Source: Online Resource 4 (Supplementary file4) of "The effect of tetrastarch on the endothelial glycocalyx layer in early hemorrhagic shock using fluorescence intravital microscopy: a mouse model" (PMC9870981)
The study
The authors withdraw 1.5 mL of blood from anaesthetised male BALB/c mice in two steps, replacing each with saline, albumin or the starch HES130 in different orders. Controls have no withdrawal or infusion. They view the skin microcirculation through a dorsal skinfold chamber and study the glycocalyx, the layer lining vessels.

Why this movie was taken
It is one of four intravital movies cited for where injected tracers lie in skin vessels. After treatment, mice received two tracers together: FITC-labelled HES130 (130 kDa) and TMR-labelled dextran (40 kDa). This is a single greyscale fluorescence view; brighter means more tracer. The file has no descriptive caption or labels, so which tracer and which treatment group are shown is unsure. The matching still images were taken about 60 min after treatment; this movie's own time, frame interval and scale are not given.

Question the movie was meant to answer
How is the fluorescent tracer distributed within the blood vessels and in the tissue around them?

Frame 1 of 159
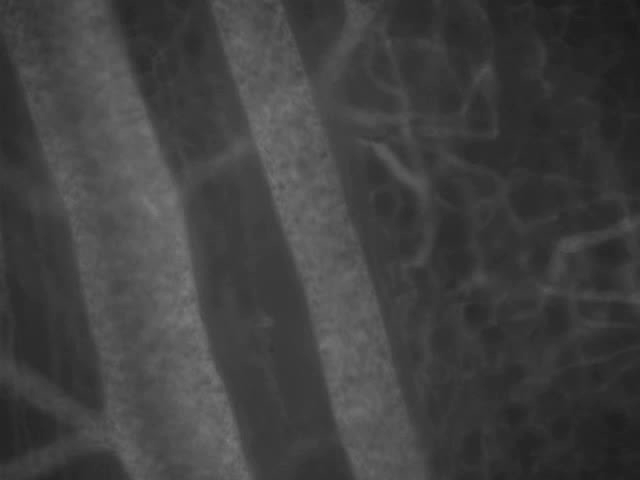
The skin's blood vessels are holding most of the tracer in flowing plasma. Two large parallel vessels run through the tissue, probably a paired venule and a narrower arteriole (the venule about 1.6 times as wide), though one frame cannot show flow direction. Side branches join or cross them, and a finer network, largely capillaries, spreads beside the narrower vessel. There it winds around rounded dark profiles that are probably fat cells.

Red cells exclude a plasma tracer, so the dark speckling inside both large vessels, clearest in the narrower one, is most likely red cells in labelled plasma. Endothelial cells line each vessel and carry the glycocalyx, a gel of proteoglycans and sialylated glycoproteins. In other work, an intact glycocalyx limits how closely large molecules approach the endothelium and helps slow their escape; haemorrhage can shed it. The experiment asks whether the fluid replacing lost blood alters that barrier, using tracers of 40 and 130 kDa; which one we see is unknown.

At this moment the lumens are clearly brighter than the tissue between them and their edges remain sharp, so the wall still maintains a gradient. That tissue is far from black: between the large vessels it gives about two-thirds of the arteriole's raw signal. This could mean some leaked tracer, but out-of-focus light, camera background and autofluorescence would look similar. The glycocalyx itself is not resolved.

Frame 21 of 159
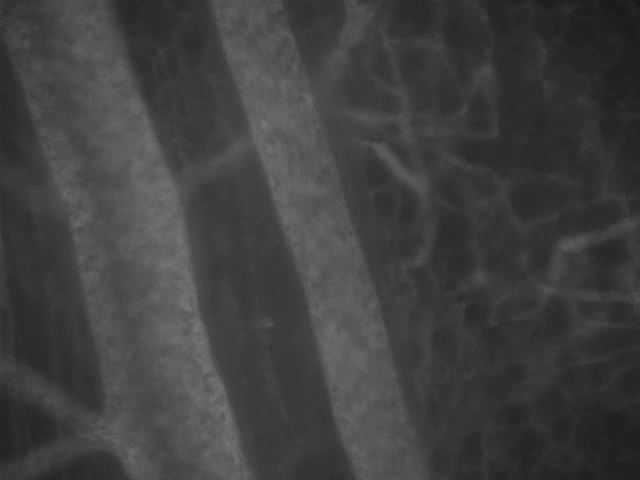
Blood in the narrower vessel appears to be flowing in pulses. Its red-cell speckle is distinct at first, then blurs into almost smooth fluorescence and returns, does so twice more, and is only partly recovered now. Cells that travel further during an exposure smear out, so this probably reflects heartbeat-driven changes in speed. The wider vessel keeps a steadier mottled texture, as expected of a venule downstream of the resistance vessels and capillaries that damp the pulse. This strengthens the arteriole–venule reading, although the unknown frame interval means the heart rate cannot be read from it.

In the wider vessel the grain is sharpest along the margins, consistent with laminar flow, in which drag at the wall slows the outermost blood. The wall-side cells move slowly enough to be followed from one exposure to the next: along both walls they advance by about an eighth of the vessel's width, away from the branch between the two vessels and toward the fork of tributaries on the outer margin.

Neither vessel visibly changes calibre, and the tissue between them does not brighten. The tracer is still carried mainly inside the lumens, with no detectable new leak over this short interval.

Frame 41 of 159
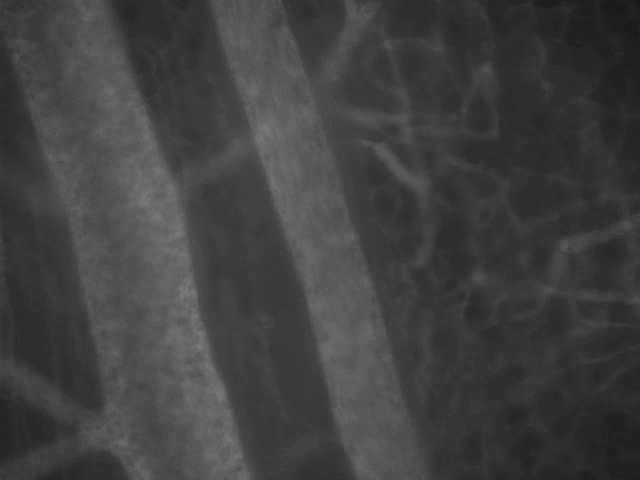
The narrower vessel is still carrying pulsatile blood: its red-cell speckle sharpens, smears and sharpens again several times, and now stretches into faint lengthwise streaks, as expected if cells are passing quickly. The repetition supports the arteriole reading. The wider vessel keeps its steadier mottle, with fine grain along its margins.

The wider vessel also looks like a collecting venule in its layout. Two tributaries merge at its outer margin, and their streams stay visible as thin parallel lanes that bend along the wall on entering. They bend the same way as the wall-side cells move, so blood is draining from the tributaries into this vessel. A darker lane also runs lengthwise inside the venule, between a brighter stream on its inner side and a moderately bright outer one; blood from different branches may be flowing side by side, with red cells more concentrated in the dark lane.

The branch between the two large vessels flares into the wider one but is blurred near the narrower one. It may pass beneath or above the arteriole, linking to the branch on its far side.

The capillaries remain filled with tracer, and neither the lumens nor the interstitium shows lasting brightness change. Any leak is too slow to detect here, but that does not show the glycocalyx is intact.

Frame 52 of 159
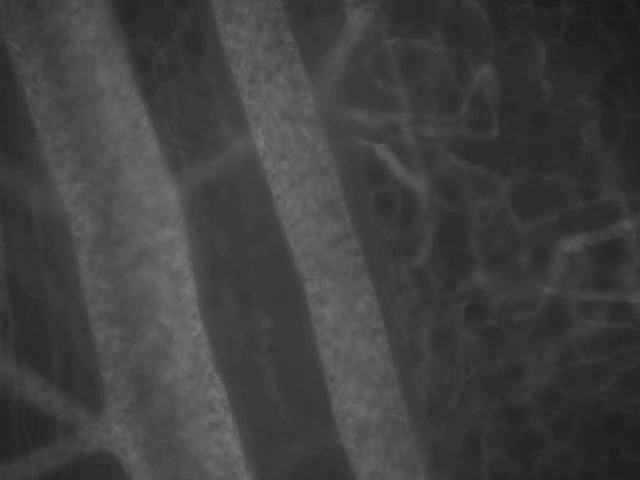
Blood in the arteriole passes through roughly one more fast–slow cycle, perhaps one heartbeat. Its red cells go from streaked to distinctly speckled, smear into nearly even fluorescence, then sharpen again until single dark specks stand out across the lumen now. This is probably the slow, diastolic part of the pulse, when each cell moves little during an exposure. Because the speckle recovers fully, the smooth phases reflect faster flow rather than loss of red cells or a lasting change in the tracer.

The arteriole does not visibly widen with the surge. Any pulse-driven stretch of its wall is too small to see here, so the pulse shows as a change in blood speed.

The venule's mottle shifts without this clear alternation, and in its core it is now more blurred than at the margins, which still fits slower blood beside the wall. The connecting branch, capillaries and interstitium are unchanged, so there is still no detectable new leak.

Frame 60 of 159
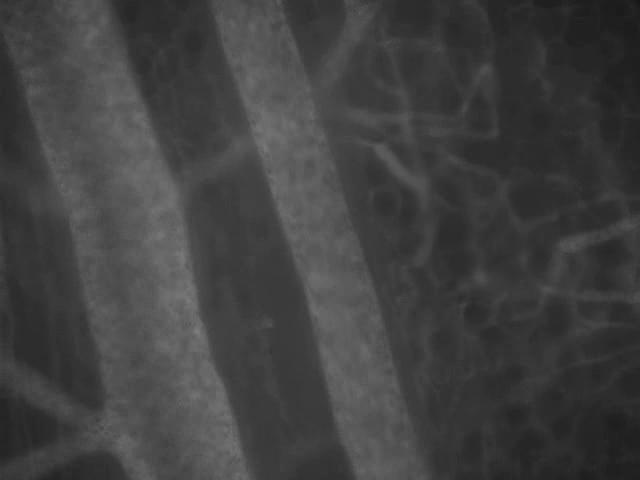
Blood in the arteriole surges twice over this interval, and the surges differ in how far they blur the cells. The red-cell speckle first softens only partly and sharpens again. It then smears into nearly smooth fluorescence with faint lengthwise streaks, and is now returning as a coarse, soft mottle. This probably means blood is slowing after a fast phase. The unequal blurring need not mean unequal heartbeats, because each exposure may catch a different part of the pulse. The file holds each exposure for about two frames, so these surges, four frames apart, are separated by only two exposures. That is too coarse a sampling to read a heart rate from their spacing.

As the arteriole slows, fine specks remain clearest along its edges while the core is blurred, consistent with the same wall drag inferred in the venule.

The venule's mottle shows no matching loss of texture. Neither vessel changes calibre, and the capillaries and interstitium keep their brightness, so the tracer's distribution is unchanged.

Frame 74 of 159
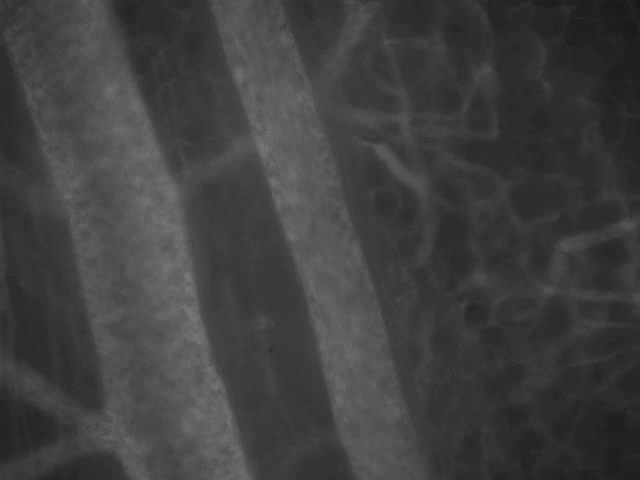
Blood in the arteriole slows, then surges twice about six frames, or three exposures, apart. Its red cells first sharpen into the coarse dark speckle of slow flow, smear into lengthwise streaks, reappear as a clear speckle, then blur into almost even fluorescence. Now short streaks and specks are returning, probably as blood slows after the second surge. The lumen's overall brightness stays similar, so the plasma tracer remains while the cells' shadows are averaged out.

Each surge probably also raises the drag on the endothelium. In other work, the glycocalyx transmits this shear to endothelial cells, which release nitric oxide and relax the arteriole's muscle. No such widening is visible here, and one pulse would be too brief to show it.

The venule keeps its mottle through both surges, so its flow remains less pulsatile. The interstitium does not brighten and the capillaries stay filled, giving no sign of new leak.

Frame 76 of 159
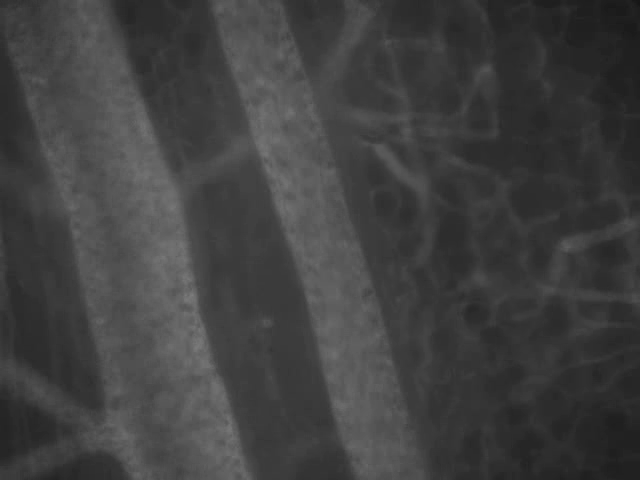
Blood in the arteriole slows further after the second surge: the short streaks give way to separate dark red-cell shadows, clearest in the upper part of the lumen and along its edges. Each cell is probably now moving only a short distance per exposure, as expected late in the pulse. The venule's mottle rearranges as new cells pass through, but does not sharpen in step, so its flow still looks damped.

The first two frames repeat one exposure, so the whole change falls in the last step. Between two successive exposures most of the cell pattern in both lumens is replaced.

Between the vessels, a faint patch now looks like a compact spot in the same place. It could be a small cell or a capillary seen end-on, but compression could also explain the change. No halo spreads from it and the surrounding interstitium stays dim, so it is not evidence of leak.

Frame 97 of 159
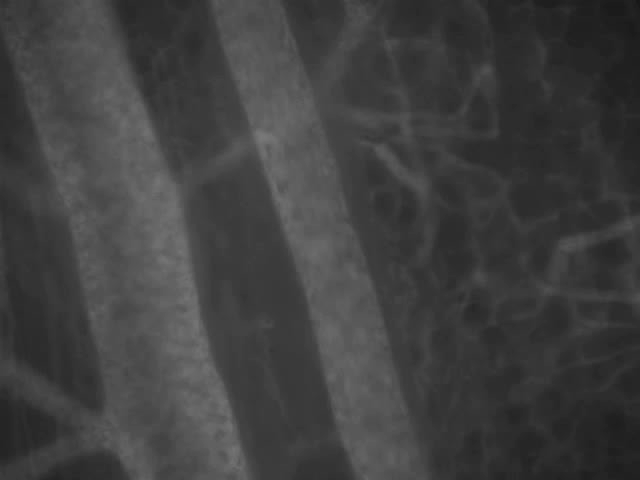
Blood in the arteriole surges about four times here. Its red-cell shadows smear into almost smooth fluorescence and return as speckle three times, then smear again, and are now mostly smoothed, with some specks left along the edges. The heart is probably still driving these pulses, while the venule keeps its mottle and marginal grain.

The fast phases also reveal the connecting branch. During the second, a faint brighter band crosses the arteriole in line with that branch and the one on its far side; now a small bright patch stands out where the branch meets the arteriole's edge. Overlapping vessels add their fluorescence, and a raised signal has been present at this edge, more or less masked by passing cells, since the start. This supports the branch passing beneath (or above) the arteriole, though it does not exclude a true opening. Plasma-rich pockets and compression probably add to the patch's changing sharpness.

The spot between the vessels dims and strengthens in place, above a faint thin line. That favours a capillary turning through focus over a free cell. The interstitium does not brighten, so no new leak is detectable.

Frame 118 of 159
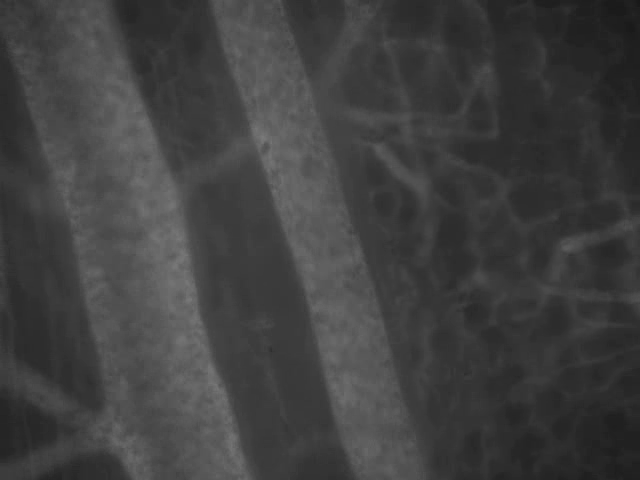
Blood in the arteriole is still being driven in pulses. It runs fast at first, smoothing the red-cell shadows, and then surges three more times with coarse speckle between: one strong surge, one that blurs the cells less, and a last strong one just before the end. Now separate dark cells are back across the lumen. The venule's core shifts its mottle without that alternation, so its flow remains damped.

One shadow on the arteriole's inner edge, beside the connecting branch, is larger and darker than its neighbours. It could be a clump of red cells or a white cell near the wall, but it is distinct only now, so adhesion cannot be claimed.

The bright patch at that edge is still there, with the dark shadow lying against it. It has stayed in one place while the arteriole's cells were replaced many times, which a passing pocket of plasma would not do. A fixed overlap with the branch, or a junction with it, is the better reading.

The capillaries stay filled and the interstitium stays dim, so the walls still show no detectable new leak.

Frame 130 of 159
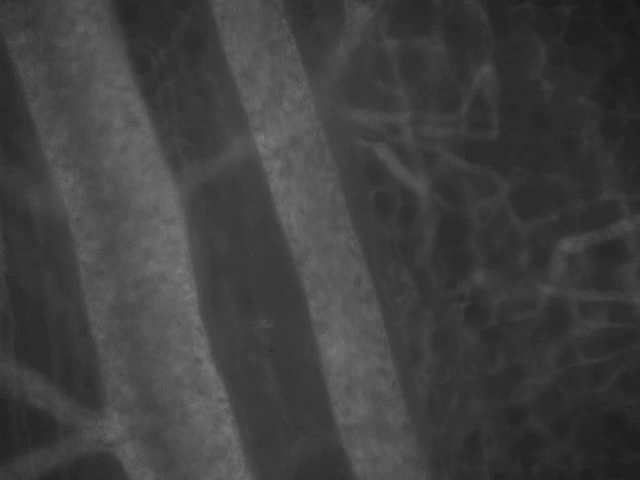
Blood in the arteriole surges and slows twice more. Its red-cell shadows smear almost at once into nearly even fluorescence with lengthwise streaks, return as coarse speckle, blur less completely, and are distinct again now. The heart is probably still setting this rhythm, while the venule's mottle keeps changing without it.

The large dark shadow at the arteriole's inner edge was gone by the first surge and has not come back. A firmly adherent white cell should have stayed, so it was most likely a passing cell or red-cell clump.

The bright patch where the connecting branch meets the arteriole stays in place, sometimes drawn out along the edge and sometimes broken by dark cells. This fits a fixed feature, such as vessel overlap, seen through a changing screen of red cells.

The venule's core keeps its darker lane, about a quarter dimmer than the stream on its inner side, possibly because red cells are concentrated there. The interstitium stays dim, so the walls still show no detectable new leak.

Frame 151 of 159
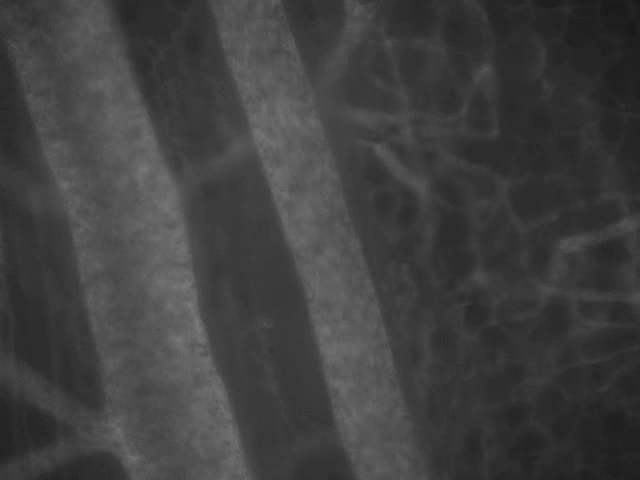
The arteriole's blood goes through about three more fast phases, probably still heart-driven. Its red-cell shadows soften, return as coarse speckle, smear again, return again, then smear to near evenness with lengthwise streaks. They are now back as a coarse mottle, as expected when blood has slowed again. The venule's mottle changes without following this rhythm.

The venule's darker core lane keeps its position and depth even as the cells within it are replaced. A lane that outlasts its cells probably reflects how red cells are distributed across the stream, rather than one passing cluster. A small dark-rimmed shape has appeared at the venule's inner margin. It could be a white cell near the wall, but seen only now, it cannot show rolling or adhesion.

The bright patch beside the connecting branch is less distinct but still brighter than the edge around it. Vessel calibres hold, the capillaries stay filled and the interstitium stays dim: the tracer remains mainly in the lumens, with no detectable new leak.

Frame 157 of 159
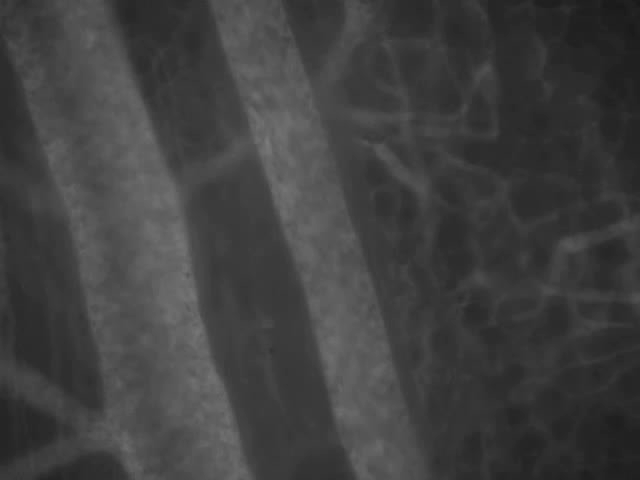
The arteriole's blood completes one more fast phase, probably another heartbeat. Its red-cell shadows hold briefly as a coarse mottle, smear to near evenness with faint lengthwise streaks, then return as a soft mottle as blood slows. Slowing is incomplete: short dark streaks still lie along the inner edge, above the connecting branch.

The bright patch beside that branch stands out again, drawn out along the arteriole between dark streaks. Cells streaming past a fixed bright overlap would break it into such a shape, so the outline need not mean a plasma gap moving with the blood.

The venule's core looks smoother, but this is mainly compression: its texture drops at regular intervals as the file refreshes, whatever the arteriole is doing. It is therefore not evidence of a venular pulse. The dark-rimmed shape at its inner margin vanished as the arteriole surged, so it was probably carried off and shows no firm adhesion.

Vessel calibres and the dim interstitium are unchanged: the walls still hold most tracer in the lumens, with no detectable new leak.

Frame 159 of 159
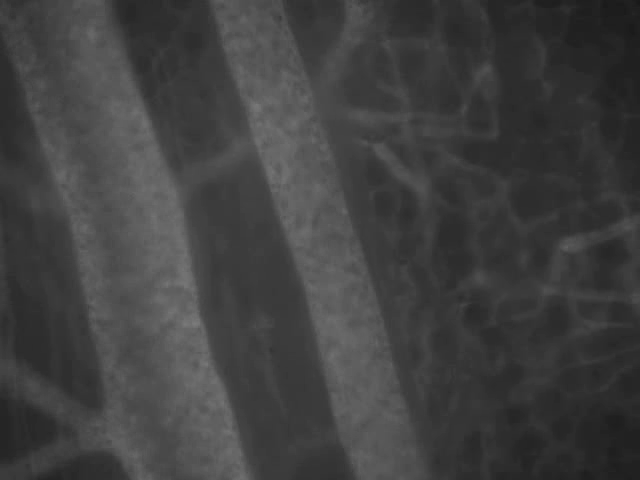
The arteriole's blood slows further as the movie ends, completing the fall from the last surge. Its streaks give way to separate red-cell shadows, clearest in the upper lumen and along both edges, while farther along the vessel the mottle stays softer. The first two frames are nearly identical, another repeated exposure, so all this change falls in the last step.

The bright patch beside the connecting branch is almost hidden as the cells rearrange, although the branch itself stays filled. Because it has held the same place through the movie, red cells are probably masking a fixed overlap or junction rather than a plasma pocket moving on. The venule's mottle is replaced without sharpening as strongly as the arteriole's, consistent with damped flow.

The spot between the vessels remains in place without a spreading halo. Across the movie, the tracer stays mainly in the lumens, with no detectable new leak. Earlier leakage could still contribute to the interstitial signal, and the glycocalyx's condition cannot be judged from this view alone.

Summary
The skin's vessels carry the tracer in plasma, which red cells exclude, so the cells pass as dark specks. Their walls hold most of it inside: from frame 1 to frame 159 the lumens stay brighter than the tissue, the capillaries stay filled and neither large vessel measurably changes calibre. Times can only be given as frames, because the interval is unknown; the 159 frames hold only about 79 separate exposures, most shown twice.

The narrower large vessel, probably an arteriole, carries pulsatile blood. Its red-cell shadows smear when flow is fast and sharpen when it slows, about 24 times in all, on average 6.5 frames (roughly three exposures) apart: distinct at frame 52, partly separated again at 76, distinct at 130 and returning at 159. The heart probably drives this, but so few exposures per cycle could disguise the true rate. The wider vessel, probably a collecting venule, receives two tributaries and keeps a steadier mottle, as expected downstream of resistance vessels and capillaries. Cells along both its walls move from the connecting branch toward the tributary fork, slowly enough to follow, and the tributaries' streams bend the same way. Brief shadows near both vessels' walls came and went, so none showed firm white-cell adhesion.

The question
The movie answers this partly. The tracer lies mainly within the arteriole, venule, side branches and capillaries. The tissue is dimmer but not empty: between the large vessels it gives about two-thirds of the arteriole's raw signal. Frame 1 shows this, and frames 52, 76, 130 and 159 show no progressive brightening or spreading halo; the interstitial signal ends about 1% lower than it began. Any leak during the recording is therefore below detection.

The tissue signal could include tracer that leaked earlier, out-of-focus light, camera background or autofluorescence; no pre-injection frame separates these. Another of the paper's movies (Supplementary file 6) shows this same field with brighter lumens and a slightly lower tissue-to-arteriole ratio (0.61 against 0.68). It may show the second tracer, but unknown exposure and background prevent a comparison of 40 and 130 kDa molecules, and no treatment comparison is possible. The glycocalyx is unresolved, so tracer retention alone does not show it is intact.

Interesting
1. The arteriole's blood pulses while its calibre stays constant: fast and slow exposures differ by well under 1% in width. Pressure waves may change speed and wall shear with little wall stretch. I am fairly confident of pulsatility, less of its cardiac origin. In the same arteriole in Supplementary file 6, the alternation switches from about 7 to about 25 frames, as could happen if a heartbeat is undersampled, though a real change of rhythm or breathing is possible. High-speed imaging with an ECG and diameter tracking would test these.

2. The venule carries a lasting darker lane, about a quarter dimmer than the stream on its inner side, in every exposure. Uneven red-cell packing or incompletely mixed streams from different branches could explain it, with moderate confidence; uneven depth or focus is also possible. Labelled red cells and velocity profiles across the vessel, above and below the junctions, would separate them.

3. A bright patch stays where the connecting branch meets the arteriole's edge, clear at frame 130 and almost masked by cells at 159. Supplementary file 6 shows it in the same place, so it is a fixed feature. During one fast phase (frame 83) a band crosses the arteriole toward the far-side branch, so I favour an overlap, with moderate confidence. If the branch truly joins, it could be an arteriole–venule shunt, but I have low confidence in that. Confocal stacks and tracking of labelled cells would show whether blood passes through.

